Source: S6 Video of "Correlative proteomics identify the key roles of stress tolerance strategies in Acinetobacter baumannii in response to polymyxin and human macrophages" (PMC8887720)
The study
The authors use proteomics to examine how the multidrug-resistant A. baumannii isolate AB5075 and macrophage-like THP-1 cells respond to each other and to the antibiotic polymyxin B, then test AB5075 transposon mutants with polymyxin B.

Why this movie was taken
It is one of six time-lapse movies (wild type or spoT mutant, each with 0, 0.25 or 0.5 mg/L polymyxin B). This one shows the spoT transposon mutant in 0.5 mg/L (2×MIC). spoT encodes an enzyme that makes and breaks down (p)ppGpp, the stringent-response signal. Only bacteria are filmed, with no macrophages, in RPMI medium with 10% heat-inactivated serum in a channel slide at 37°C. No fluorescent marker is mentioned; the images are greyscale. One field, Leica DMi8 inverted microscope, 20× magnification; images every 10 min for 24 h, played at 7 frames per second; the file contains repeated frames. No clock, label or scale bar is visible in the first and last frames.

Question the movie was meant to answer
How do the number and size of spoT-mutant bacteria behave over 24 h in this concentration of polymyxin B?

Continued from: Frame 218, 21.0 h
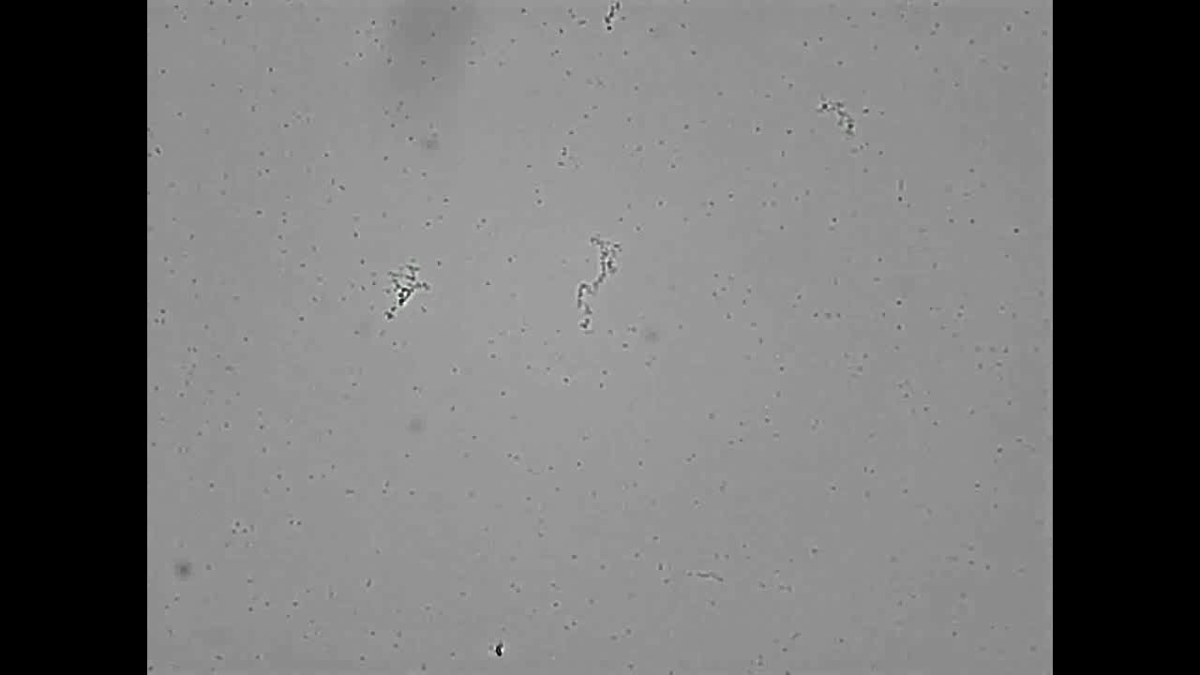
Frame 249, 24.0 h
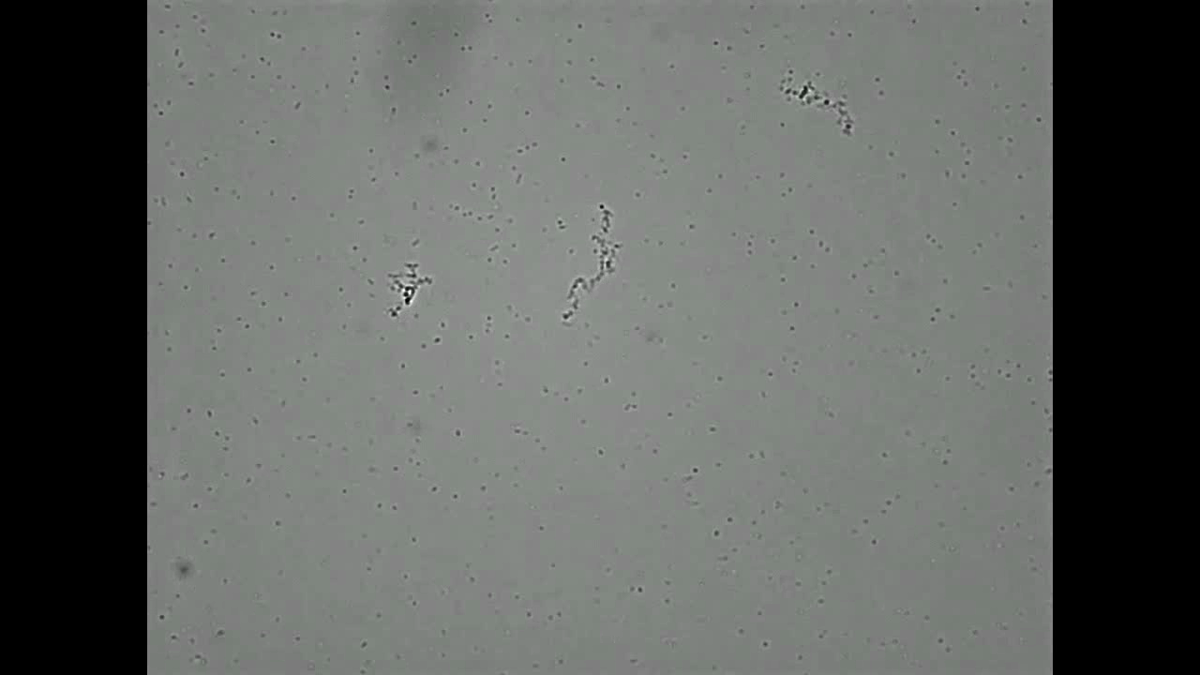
The spoT mutants' anchored clusters end the film larger because they go on capturing drifting groups. The small aggregate that entered at 21.0 h drifts toward the central cluster, lies just above it at 22.1 h, and by 22.3 h has stuck as a new upper end that holds to 24.0 h. The cluster near the field's edge gains a whole second group: an aggregate drifting in from upstream at 23.4 h is joined to it by 23.5 h, as a beaded branch it keeps while swinging outward. The third cluster gains nothing obvious. Each captured group probably gives the flow more surface on which to catch others, and dead cells could take part.

Free cells remain numerous, compact and mostly single, with no clear filaments: roughly 500 to 600 in the field, about twice the starting number and somewhat below the level of 4 to 7 h. After 24 h at twice the MIC the population has neither multiplied exponentially nor visibly lysed en masse, whereas without drug the same mutant crowds the whole field in the companion film. Prolonged arrest, death with intact walls, or slow division balanced by loss would all fit; telling them apart needs a viability stain or regrowth without drug.

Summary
Polymyxin B binds lipid A in the outer membrane of *A. baumannii* and can kill cells while their wall keeps its shape. SpoT in this species only breaks down (p)ppGpp (PMC9974481), so the mutants probably meet this stress with too much of that signal, unless the insertion leaves some function. About three hundred compact, mostly single cells showed no net growth to 1.9 h. Their density then rose about two-and-a-half-fold by 4.1 to 4.3 h, through a little division, late settling or drift. It held to about 7 h, slipped by about a quarter by 8.5 to 10.5 h, and stayed near 500 to 600 cells to 24 h. Apparent losses at 11.4, 20.2 and 20.9 h recovered.

Most cells never anchored and were carried by liquid flow. A few groups held to the floor from about 4 h, with another from about 13.5 h. They bent with the flow, and one probably slipped and reattached after 14.4 h. They enlarged in sudden steps at about 4.7, 6.6, 7.5, 7.9, 9.1, 18.3, 20.3, 22.3 and 23.5 h by catching drifting cells or groups, too abruptly for division; dead cells could take part. The clump enlarged at 6.6 h broke away by 7.0 h.

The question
The movie answers well for local number, less well for fate. Number: density rises between about 2.4 and 4.1 h, falls back a little after 7 h, and shows no later sustained increase or collapse; compare 0.0, 6.3, 9.6 and 24.0 h. Because cells drift through the field, this tracks local density, not births and deaths, and cells within clusters are hard to count. Size: single cells stay compact throughout, with no widespread filamentation or swelling. They look smaller and fainter later, but contrast and compression change too, so modest shrinkage cannot be judged. The companion films give the comparison. Without drug the spoT mutant grows at once, about eightfold in 1.9 h, and crowds the field. Wild type in the same polymyxin dose stalls for about 3 h, then multiplies, with some larger bodies and groups, and covers the field by about 14 h. The mutant at half this dose also fails to multiply. The lasting block therefore needs both drug and mutation, with one field filmed per condition. The movie cannot separate arrest, death with intact walls, or slow division balanced by loss.

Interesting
1. Anchored clusters grow by capture, so their size is a poor measure of growth. I am confident of capture, most directly at 20.3, 22.3 and 23.5 h where the free group is seen just before, but not of the glue. Flow-cell imaging with pilus or matrix mutants, DNase, serum-free medium and pre-killed cells would test it.

2. Density rises by 4.1 h, stalls, then slips after 7 h, just when wild type at this dose is regrowing. A few mutants may divide until delayed killing or excess (p)ppGpp stops them, or cells may simply settle and drift in. Confidence in the rise is high; in division, low to moderate. Tracking immobilised cells with a viability dye, measuring free polymyxin and (p)ppGpp, complementing spoT and plating without drug would separate these.

3. One thread, followed from about 20.0 to 21.0 h as it turns and bends, and a straight rod at 20.5 to 20.7 h, each several cell lengths long, could be rare elongated cells in which division failed, chains, or debris. Confidence is low, and longer curved fibres in the film at half this dose favour debris. Membrane and DNA stains at higher magnification would show whether they are cells.

